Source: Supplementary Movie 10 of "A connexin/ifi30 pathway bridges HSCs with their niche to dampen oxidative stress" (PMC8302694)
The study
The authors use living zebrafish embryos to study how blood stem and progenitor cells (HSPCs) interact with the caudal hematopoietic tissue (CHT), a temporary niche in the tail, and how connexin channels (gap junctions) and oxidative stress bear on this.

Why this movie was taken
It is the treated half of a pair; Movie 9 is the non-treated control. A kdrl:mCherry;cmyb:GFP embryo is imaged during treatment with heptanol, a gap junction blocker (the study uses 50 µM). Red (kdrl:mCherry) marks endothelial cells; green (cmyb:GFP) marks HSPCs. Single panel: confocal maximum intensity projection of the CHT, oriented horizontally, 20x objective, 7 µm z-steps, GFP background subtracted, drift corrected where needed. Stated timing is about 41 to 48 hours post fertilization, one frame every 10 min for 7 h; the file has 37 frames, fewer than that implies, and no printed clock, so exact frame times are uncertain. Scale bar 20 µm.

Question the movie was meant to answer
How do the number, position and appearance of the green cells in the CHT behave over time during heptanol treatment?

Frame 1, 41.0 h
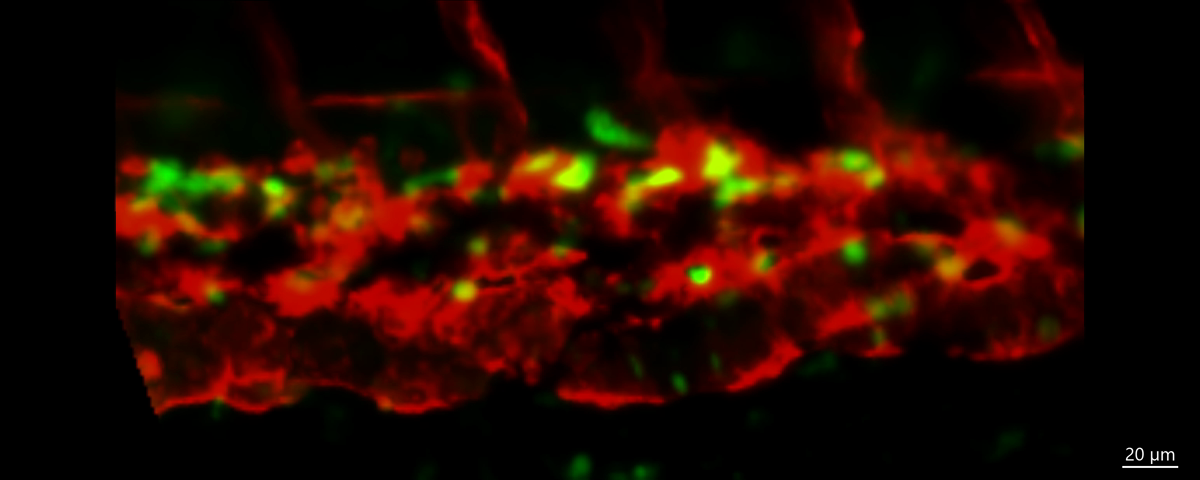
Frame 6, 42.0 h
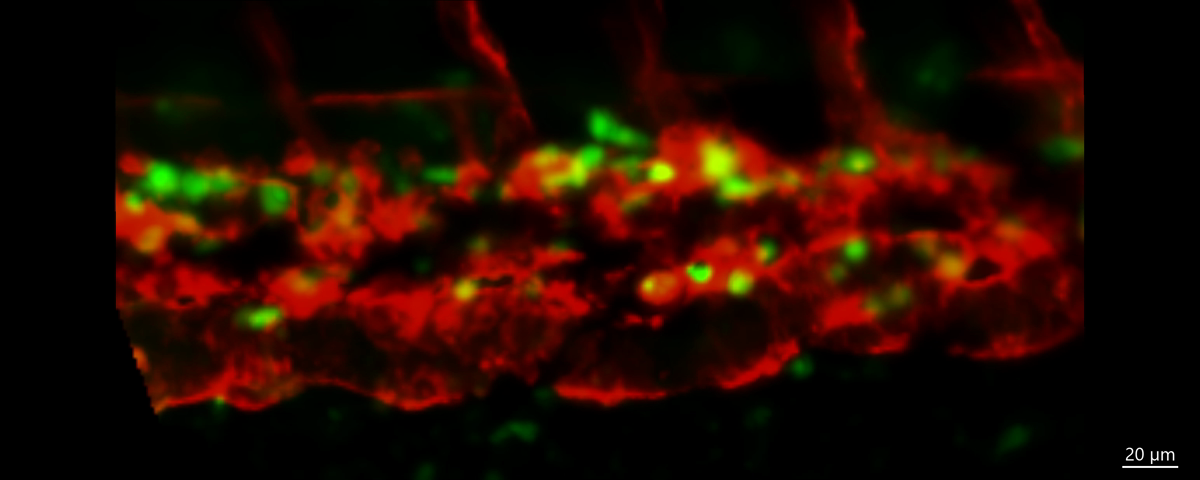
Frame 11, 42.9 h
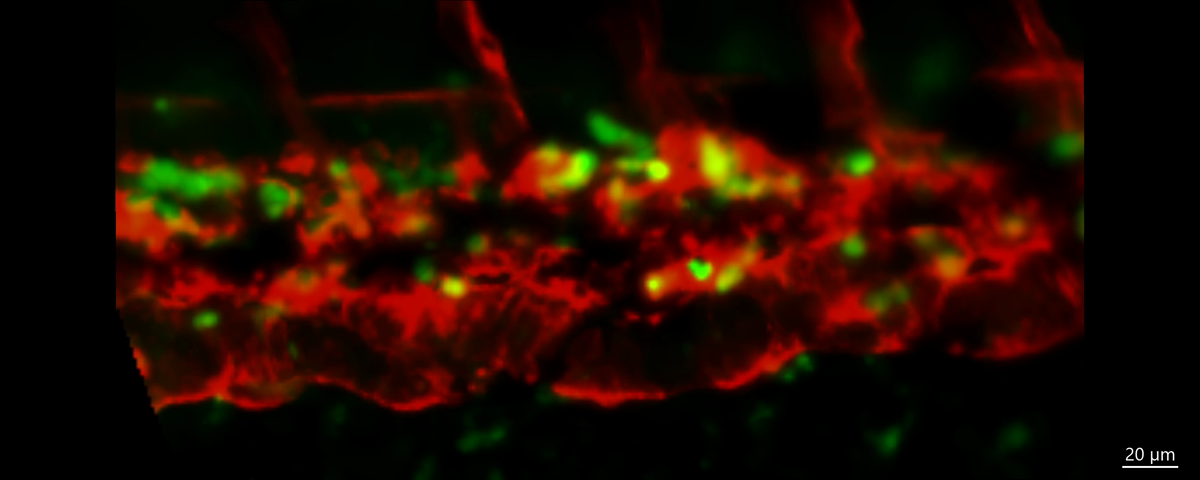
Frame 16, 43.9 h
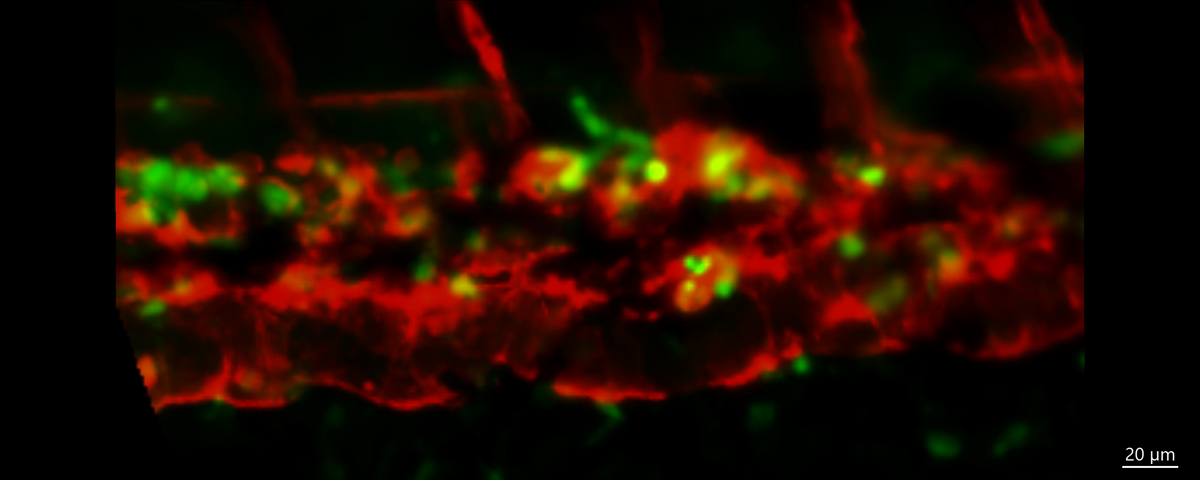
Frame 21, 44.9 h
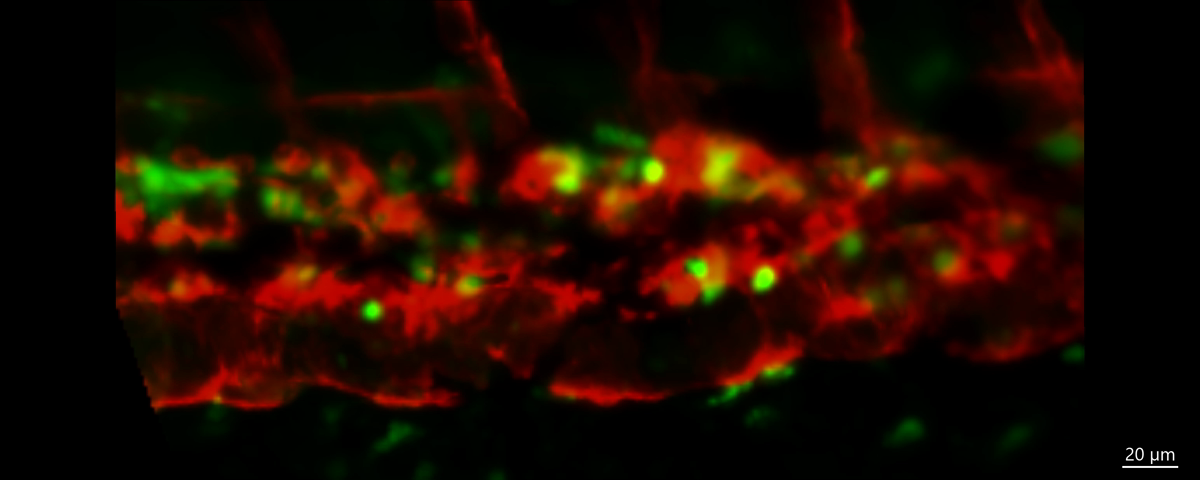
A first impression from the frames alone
One barely GFP-positive cell in the interstitial gap lodges on the plexus and becomes among the brightest cells there. Seen: a very faint GFP cell lies in the gap at about 41.2-42.4 h and reaches the mid-plexus wall by about 42.9 h. It trails a dim GFP extension dorsally at about 43.9-44.5 h, brightens unevenly, and is compact and bright by 47.4-48.0 h. The notes treat only the last step, as possible uptake of, or overlap with, its double-labelled neighbour, but the rise began hours before that. Inference: cmyb reporter may be switching on after lodging, in a cell that approached through tissue rather than blood. Movement into the focal planes, or a second overlapping cell, could explain some of the rise, especially the late jump at 47.4 h.

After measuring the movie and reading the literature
Faint green cell brightens, joined by brighter bodies
In one drug-treated fish embryo a nearly invisible green object between tail vessels grows brighter over about five hours, but a second bright body and then a bright neighbour overlap it, so this projected movie does not show one cell switching on its blood-stem-cell reporter.

The first reader proposed that a barely green cell approaches the caudal plexus through tissue, lodges, and then switches on its stem-cell reporter. The test that would settle this, green summed through depth, cannot be run on a projection. What can be measured supports a brightening object, but not that history.

One faint object, about 5 um wide, lies in the unlabelled gap from frame 1. It moves only a few pixels and settles on the plexus wall around frames 10-11. Green in a fixed disk rises about 3-fold by frames 8-10 and about 8-fold by frame 26. It is the strongest riser of 82 tracks in this movie; 2-fold rises and falls are balanced, 6 and 7 of 82.

Three results narrow the claim. First, the early rise comes before contact, so "after lodging" is wrong. It is also not unique to this object: fin-fold green and a spot just dorsal rise over the same frames, while another nearby spot falls. Second, from frames 11-15 a compact bright core separates from a dim round body. Third, in frames 27-29 the object dims while its double-labelled neighbour grows, and in frame 34 the neighbour vanishes as the target gains. The target reaches its highest values only in frames 36-37.

The best reading is a composite: a dim object joined, by contact or overlap, by brighter bodies. Some measurements go against it. Frames 1-10 have no touching neighbour, both bodies brighten together in frames 30-33, and the target gains only 18k when the neighbour loses 72k. Uptake by a phagocyte, depth change and reporter onset all remain possible. Uptake has precedent: PMC9524573 shows macrophages taking up stem-cell fluorescence in this tissue, and the source paper reports stem-cell death under heptanol. No macrophage marker is present here, so uptake is untested. So are position outside the vessels and any role for heptanol.

I read 0 of 3 other movies as repeats, after discounting 3 flagged tracks of 213; Movies 1 and 2 were measured but not viewed. A possible second case in the same embryo's fin fold is two cells gathering.

The source paper uses this movie for cell counts and does not describe this object. Its raw stacks are stated to be public; depth-summed green over frames 1-10 would separate reporter onset from depth. I score the single-cell story as an artefact of following overlapping bodies, with a small early rise left unexplained.

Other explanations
1. Uptake of GFP material from dying stem cells by a dim phagocyte, about 17%. For: lumpy interior, bright core in a dim body, thread-like extension; the source paper finds more TUNEL-positive HSPCs with heptanol (Fig. 6a,b); PMC9524573 shows such uptake. Against: no macrophage marker; no fragment seen entering in frames 1-10; only 18k of 72k gained in frame 34.
2. Depth or coverage change, about 16%. For: 7 um steps against a roughly 5 um object; fin-fold green and the dorsal spot rise over the same frames. Against: the object does not narrow as it brightens; the spot at (477,246) falls.
3. cmyb reporter rising in one cell, about 10%. For: gradual early rise, nearly fixed place. Against: the rise precedes lodging; other green structures rise with it; later signal is not one body.
4. Movement of the bright upper cell into the object along the thread, about 5%. For: the upper spot at (411,225) fades from 93-111 to 41 in frames 17-21. Against: the object has no matching step.
Unlikely as sole cause: display gain drift, bleaching, duplicated frames, in-plane drift.

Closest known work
Nearest, opened: PMC9524573, macrophages contact, groom or engulf HSPCs in the zebrafish CHT and take up fluorescent HSPC material, also seen with cmyb:GFP. Same: tissue and reporter. Differs: macrophages labelled, 2-3 dpf, no heptanol. What is left as new: only an unexplained early rise of about 3-fold in 1 dim object; uptake is not shown here.
PMC8302694 (source, opened): heptanol causes HSPC loss and death; no brightening cell.
PMC5105072 (opened by keyword): cmyb-GFP cells counted after infection; no onset tracking in the passages read.
PMC9391045 (abstract only): single HSPCs tracked to niche pockets in larval kidney marrow.
Nine title and abstract searches gave no paper on cmyb:GFP switching on after lodging.

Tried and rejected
Gaussian fits were usable in frames 1-11 and 15 but failed later because bodies overlap. The first tracker lost the target; a second with gap closing recovered it, so the measurement finds the visible case. The other Movie 10 track above 4-fold (fin fold, 28 to 248) is two lumpy cells gathering beside a dim cell that stays dim; the tracker switched bodies, so its fold is unreliable. In-plane shift is under 2 px until frame 19 and about 10 px by frame 37. Local background under the target rises from 0 to 9 by frame 26 and was subtracted. Not run: a position-matched comparison of all spots over frames 1-10, and any depth sum.

